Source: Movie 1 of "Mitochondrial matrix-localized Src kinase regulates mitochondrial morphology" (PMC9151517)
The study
The authors compare mouse embryonic fibroblasts (MEFs) with and without Src, and HeLa cells with altered Src levels, to ask whether Src has a role in mitochondrial morphology and dynamics.

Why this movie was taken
It shows the Src-expressing control, a live "Src+/+" MEF (these cells have Src but are knocked out for the related kinases Yes and Fyn), untreated. It belongs to a set used to count mitochondrial fusion and fission events. Green is mtGFP, a GFP targeted to the mitochondrial matrix, imaged by live confocal microscopy. There is one panel; the yellow box is enlarged in the inset at lower right. Arrows in the inset mark examples chosen by the authors. The printed clock runs from 00:00 to 07:42, apparently min:s, or about 11 s per frame over 43 frames; the methods instead state imaging every 2.5 s for 450 s. No scale bar is visible in the frames supplied.

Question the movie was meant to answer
Do individual mitochondria join or divide during the recording, and if so where and when?

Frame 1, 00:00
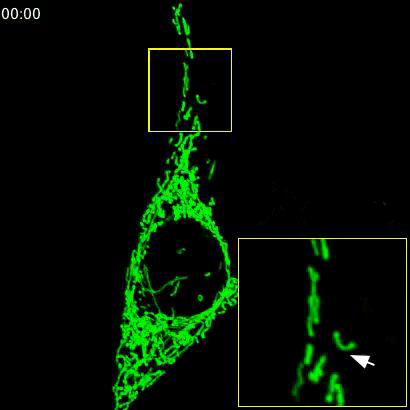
This fibroblast distributes its mitochondria unevenly. They crowd around the nucleus and into the broad end of the cell body as a dense meshwork of tubules, then thin out along a narrow process into separate short rods. The nucleus is the large area without mtGFP; the few threads and one small ring across it are probably mitochondria passing just over or under it.

In mammalian cells, mitochondria travel mainly on microtubules, and the rods lined up along the process fit such tracks, though no microtubules are labelled here. Mitofusins join outer membranes and OPA1 joins inner membranes, letting partners mix matrix contents, while Drp1 constricts and divides tubules. The balance sets mitochondrial length and connectivity. The study asks whether Src shifts that balance, and this untreated Src-expressing cell provides the baseline.

The sparse process is where single events can best be followed. The authors' arrow marks a short, curved mitochondrion lying apart from the main file, with free ends and clear cytoplasm around it. Its neighbours are mostly separate rods, some touching or overlapping. Because mtGFP fills the matrix, a continuous signal suggests one organelle, but two abutting mitochondria could look the same. One frame cannot show joining or division; that needs lasting connection and shared movement, or a tubule that thins, breaks and separates.

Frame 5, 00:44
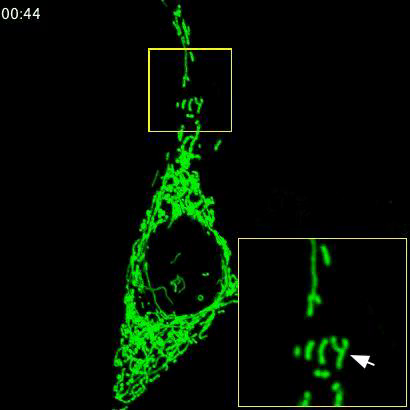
The curved mitochondrion has gained a partner, making this the first candidate fusion. The authors probably chose it as one, since the same arrow style marks fusions in their companion movies. A tubule reached out from the cell-body side and met it by 00:22. By 00:33 a short rod lay beneath it, separated from the tubule below, and by 00:44 curve and rod form a continuous Y. Fusion is likely, but abutting organelles could look the same until they move together or mtGFP is seen to mix. The gap below the rod may mark a fission, unless rod and tubule were only touching.

Farther out, a mitochondrion extended a thin tubule to another rod by 00:22, then drew back over the next two frames, so that contact did not last. In other cells, kinesin pulls such tubules along microtubules; probably similar transport brings partners together here.

Over or under the nucleus, a side branch of a long thread reached a hooked mitochondrion until 00:33, but by 00:44 its tip has come free and bends away. That is either a touch ending or a fission at the junction. In the process, an L-shaped mitochondrion becomes a bent rod and a separate short piece over the same interval, a possible fission or just two neighbours parting.

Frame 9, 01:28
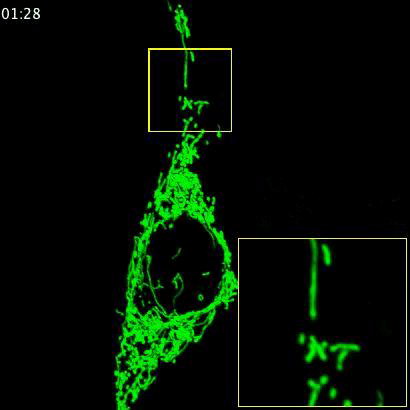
The fusion candidate now looks stronger: the branched mitochondrion has stayed in one piece for 44 s, its two arms swinging apart from a Y into a T while the stem stays attached. Organelles that merely abutted would be likelier to slip apart, though without seeing matrix GFP mix this remains an inference.

Its neighbours show how easily contact fails to last. The long tubule in the process extended toward the cell body and reached a rod by 00:55, then had withdrawn by 01:17, leaving a gap. This is probably a touch without fusion, although a brief fusion followed by fission could look similar. That rod and the bent one beside it met tip to tip by 01:17, yet by 01:28 they form an X; the shifting junction fits crossing or sliding better than a settled end-to-end fusion.

Toward the cell body, a short piece appears to have joined a tubule as a small fork, another possible fusion, while a small bead separated from the neighbouring tubule by 00:55, a possible fission.

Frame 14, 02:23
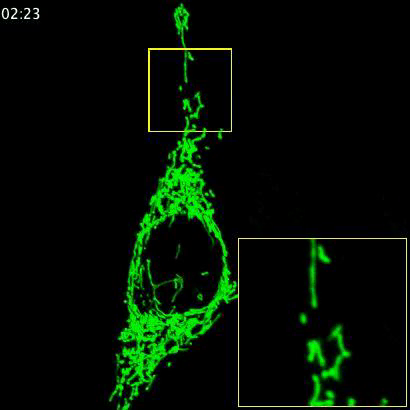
The branched mitochondrion gains neighbours at both ends and may have joined the cell body's network briefly. It kept its T shape to 01:50, over a minute after it formed, which strengthens the fusion reading, and a short side arm still shows at 02:23. At 01:50 a small bead lay between its stem and the tubule from the cell body; by 02:01 mtGFP runs through all three. At 02:12 the gap lies between stem and bead, but at 02:23 it lies between bead and tubule, so the bead has changed partners. Brief fusion with fission at a new site would do this, but a bead touching each neighbour in turn would look the same. A short piece, perhaps from the crossed rods, also meets one of its outer arms from 02:01.

Those rods shift from an X to an inverted V yet stay together, so fusion there remains unresolved. Over or under the nucleus, the long thread's side branch, which had shortened after losing the hooked mitochondrion, reaches it again by 02:12 and still holds at 02:23. The hooked mitochondrion's own thin tail reached the perinuclear network by 01:50 and has parted from it by 02:23. Both are possible fusions, unless the partners lie at different depths.

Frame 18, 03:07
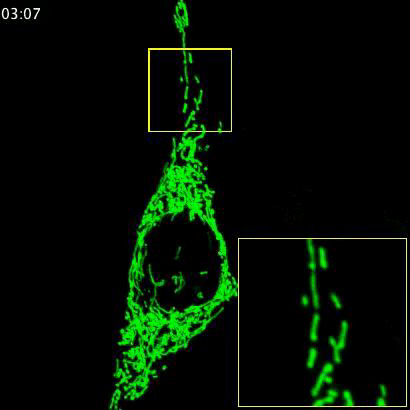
The mitochondria in the process are now mostly separating, and the contact across the nucleus ends much as a touch would. The thread's side branch held to the hooked mitochondrion from 02:12 to 02:45 and was broken by 02:56. What remains is a short stub about as long as the branch was before the contact, so the branch has probably just withdrawn, as it did after 00:33. Brief "kiss-and-run" fusion, reported in MEFs and HeLa cells (PMC3359327), cannot be excluded, because uniform mtGFP would not show an exchange of contents.

The bent chain straightened by 02:34. By 02:45 a short piece lay beyond its outer end and then moved outward. This is a possible tip fission by Drp1, but a piece of similar length had met that end only at 02:01 and may simply have left again. By 03:07 a gap also separates the remaining, now forked, mitochondrion from tubules nearer the cell body.

The crossed rods slid tip to tip and then parted by 03:07, favouring contact without lasting fusion. The long tubule now nearly meets the outer rod.

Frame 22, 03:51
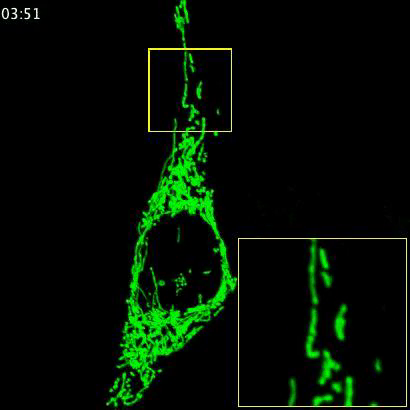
The two formerly crossed rods, which had just parted, probably fuse end to end now. The rod nearer the cell body closes the gap by 03:18; by 03:29 mtGFP runs through both, and by 03:51 they form one long L. Staying joined for 22 s while bending favours fusion, though a faint notch remains near the join. The L's outer end now almost meets the long tubule, after a wide gap until 03:40.

The forked mitochondrion folds its arms together into a single thick rod by 03:40; side-by-side merging and overlap are both possible. The piece that left its tip earlier keeps travelling outward and reaches the next rod's tip, without clear joining.

Over or under the nucleus, the thread's side stub rounds up and by 03:51 is a separate small body, a possible fission. The hooked mitochondrion turns into a row, then a cluster, of beads between 03:29 and 03:51. That could be multiple fissions or "pearling", in which thin bridges too dim to see still link the beads; rejoining would favour pearling.

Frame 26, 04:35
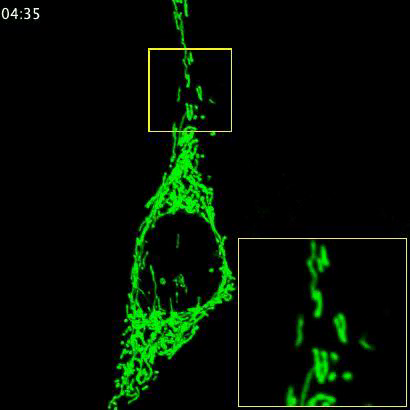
The process keeps exchanging partners, and the best recent fusion candidate comes apart. The L's join becomes a stepped offset at 04:02, and by 04:13 its outer part stands alone, with the inner part probably now among the rods toward the cell body. Separating where they met suggests the rods touched or fused only briefly, so my "probably fuse" at 03:51 was too strong. The outer rod then bends and by 04:35 meets the long tubule's tip, a new possible fusion.

A clearer fission candidate arises at the tubule reaching from the cell body: it lengthens to 04:13, and by 04:24 a separate rod lies beyond its tip, which moves outward by 04:35. Probably Drp1 cut it and microtubule motors carried it off.

The folded mitochondrion shows two strands again at 04:02 and 04:35, favouring folding over merging. The travelling fragment now lies alongside its neighbour without proven joining. Over or under the nucleus, the bead cluster persists, so pearling remains unresolved.

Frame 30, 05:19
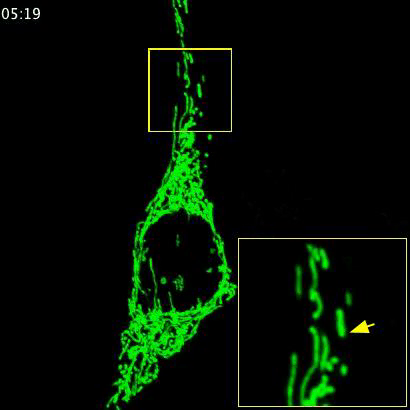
The process loses one long connection and builds another. The long tubule had run unbroken into the outermost mitochondria, but by 04:46 a gap has opened along it, and by 05:08 a second gap nearer the cell body isolates a short rod between the two. The second gap nearly closes again at 05:19, while the first persists. A break within a tubule that had been continuous for minutes is a clear fission candidate, probably Drp1-driven, although its thin part could have left focus.

At 04:35 a thin tubule from the cell body touched the base of a short rod, and by 05:08 the two form one smooth curve that holds at 05:19 as it straightens. This is probably an end-to-end fusion, though they may already have been joined. Ahead of it, the bent rod has stayed against the long tubule for 44 s while curling, which strengthens that fusion candidate, although their junction still narrows.

The rod probably cut from the cell-body tubule runs outward, and its presumed parent also extends outward, consistent with microtubule transport. The authors' arrow marks the folded mitochondrion, now a single slim rod since 05:08. My preference for folding over merging is therefore less secure, though stacked strands could look the same. Near the nucleus, the beads have not rejoined after nearly 90 s, so pearling gains no support.

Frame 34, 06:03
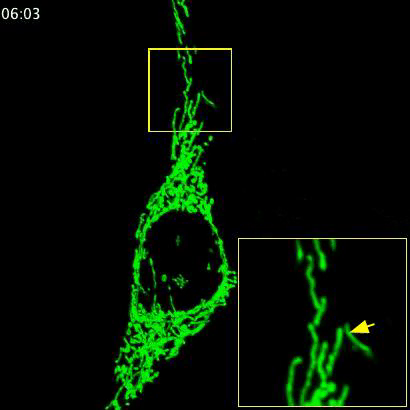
The folded mitochondrion has probably divided, at the site the authors' arrow marks in the style they use for fissions in companion movies. From the slim rod, a curved foot swings out by 05:30; by 05:41 a straight rod and a hooked strand lie side by side with a gap, and by 06:03 the strand has swung away. Their parting supports two stacked strands over one merged rod. Drp1 may have cut the fold, although two mitochondria that were only pressed together would part the same way.

The straight rod may gain a new partner at once: by 06:03 a long tubule runs from its place to the cell body, where only short pieces lay at 05:52. That could be rapid fusion or a tubule arriving by transport.

In the central file, the curve from the cell body appears continuous with the bent rod at 05:41, but their ends are offset by 05:52. The bent rod's junction with the long tubule also shifts from tip to side, which suggests sliding and weakens my earlier fusion reading. Over or under the nucleus, a thread that had grown out from the perinuclear network loses its tip as a separate bead by 06:03, another possible fission.

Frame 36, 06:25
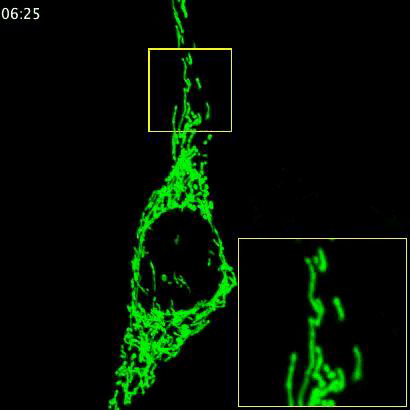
The mitochondria on either side of the arrowed site now move independently in opposite directions, so they are clearly two organelles. The hooked strand travels toward the cell body while a short rod stands between it and the main file at 06:14, then moves outward by 06:25. Opposing kinesin and dynein transport probably carries them apart. This supports a separation at the arrow, but not whether Drp1 cut one mitochondrion or two pressed together parted.

The long tubule seen at 06:03 broke up within 11 s, leaving that rod, a bead and a piece nearer the cell body. My rapid-fusion suggestion now looks weaker, though fusion followed at once by fission remains possible.

In the central file, curve, bent rod and long tubule touch again as a stepped chain; the sharp offsets favour contact over proven fusion. Over or under the nucleus, the bead cluster has drawn out into short threads, which revives pearling, although refusion or another tubule entering focus could do the same.

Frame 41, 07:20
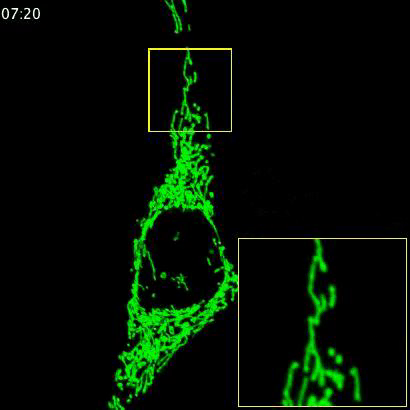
The central file probably gains a fusion at its outer end while breaking near its base. The long tubule's tip meets the short rod beside it by 06:47, and by 06:58 they form a smooth hairpin. At 07:20 a thin tubule extends outward from the apex, while both arms stay attached. Being drawn out together favours fusion over contact, and a kinesin pulling along a microtubule could produce such a stalk.

At the long tubule's other end, the bent rod stays attached and moves with it, its free tip standing out as the side branch first seen at 05:52. That restores some support for the fusion I had doubted. Its link to the curve from the cell body opens at 06:58 and touches again by 07:09, which fits reversible contact better. The free rod bends and swings alongside the branch, without proven joining.

Closer to the cell body, the curve's base becomes a lasting fork, by fusion or overlap. Below the fork the curve is unbroken at 07:09, but at 07:20 a dark gap cuts it and leaves a stub on the fork. This is a clear fission candidate, probably Drp1's work. Beside it, a looped tubule breaks into beads by 06:58; two remain apart at 07:20, so fission is likely, although pearling is possible.

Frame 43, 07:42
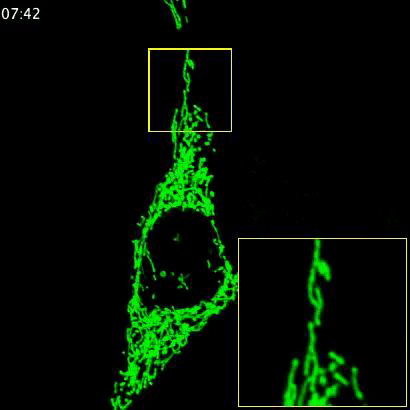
The free rod has probably been carried outward to the hairpin, making one last fusion candidate. By 07:31 it is missing from beside the bent rod, and the hairpin's short arm is longer by about a rod's length, with a kink where they would meet. By 07:42 that arm is short and thick, so the rod may have folded back along it; fusion is unproven.

The bent rod stays attached to the long tubule, favouring fusion there, while its tail parts from the curve by 07:42, again reversible contact. The gap in the curve widens by 07:31, and its cell-body end bends across to the fork's other strand and still meets it at 07:42. A probable fission has thus been followed by a possible fusion with a new partner. The two beads closer to the cell body now form one short rod. That weakens my "fission is likely": pearling or rapid refusion fits as well.

Overall, mitochondria in this process repeatedly join and part within tens of seconds, with no obvious net fragmentation. The strongest fusions are those that moved as one; many contacts were transient. Src's role needs the comparison cells.

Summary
This fibroblast keeps a dense mitochondrial meshwork around its nucleus and a sparse file along one process. There, transport, probably along unlabelled microtubules, repeatedly brings mitochondria together and draws them apart. In other mammalian cells, mitofusins and OPA1 fuse partners and Drp1 divides them.

A curved mitochondrion met a tubule and rod and formed a branched whole by 00:44. It kept its shape past 01:50, then met a bead and the cell-body tubule at 02:01 and was apart from that tubule again by 02:23. Two rods formed an L at 03:51 but parted by 04:13. A rod left the cell-body tubule at 04:24 and moved outward. The long tubule linking the file to the outermost mitochondria broke between 04:35 and 05:08. A folded mitochondrion opened into two between 05:30 and 06:03, and its parts then moved independently. At the file's outer end, two mitochondria formed a hairpin by 06:58 and were drawn out together; near its base, the curve broke at 07:20 and its cell-body end met another strand by 07:31. Despite this exchange there was no obvious net fragmentation: traced tubule length in the boxed process rose about 1.6-fold, mostly after 04:35, as tubules advanced from the cell body. The whole cell shifted slightly the same way, so part of that gain is movement. Shape alone cannot show that fusion and fission rates were equal.

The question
Partly. Mitochondria probably both join and divide, mostly where single organelles are resolved in the process. By the arrow convention of the companion movies, the authors mark the curved mitochondrion (00:00 to 00:44) as a fusion and the folded one (05:19 to 06:14) as a fission. The best fusions are the branched mitochondrion (00:44 to 01:50) and the hairpin (06:58 to 07:20), because their parts stayed attached while moving. The best separations are breaks within tubules that had been continuous: the cell-body tubule (04:13 to 04:24), the long tubule (04:35 to 05:08) and the curve's base (07:09 to 07:20). The arrowed site (05:30 to 06:25) also ends as two organelles, although these may have been stacked beforehand.

Uniform mtGFP labelling cannot show matrix mixing, and about 11 s between frames hides intermediate steps, so exact counts are unsafe. The meshwork is too dense to score. Without the Src-deficient cells, this control says nothing about Src's effect.

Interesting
1. The hooked mitochondrion over or under the nucleus became beads by 03:51 while nearby threads stayed tubular. This may be local pearling or fission, perhaps from depolarisation or light stress. In fission-restricted fibroblasts, light-induced pearling appeared only with red dyes (PMC11853634), so light is an uncertain cause here. The beading is clear, its cause unknown. Imaging TMRM with a Drp1 marker at lower light would help.

2. Many contacts parted within tens of seconds. One long thread's side branch reached the hooked mitochondrion twice, until 00:33 and from 02:12 to 02:45, and withdrew each time. Such contacts may be failed tethering or kiss-and-run fusion, a sequence reported in MEFs and HeLa cells (PMC3359327), which could share contents without lasting networks. I am confident of the partings but not of any exchange. Photoactivating matrix GFP in one partner would test this.

3. The outermost mitochondria form a looped cluster joined to the file by a thin tubule at 02:23. That tubule breaks after 04:35, and a gap that widens after 06:36 separates the cluster from the file at 07:42. Fission followed by outward transport may isolate a distal population, or the process itself may have moved or shifted focus. I am moderately sure of the gap, less of its cause. Labelling microtubules and membrane in z-stacks, with kinesin-1 inhibited, would distinguish these.

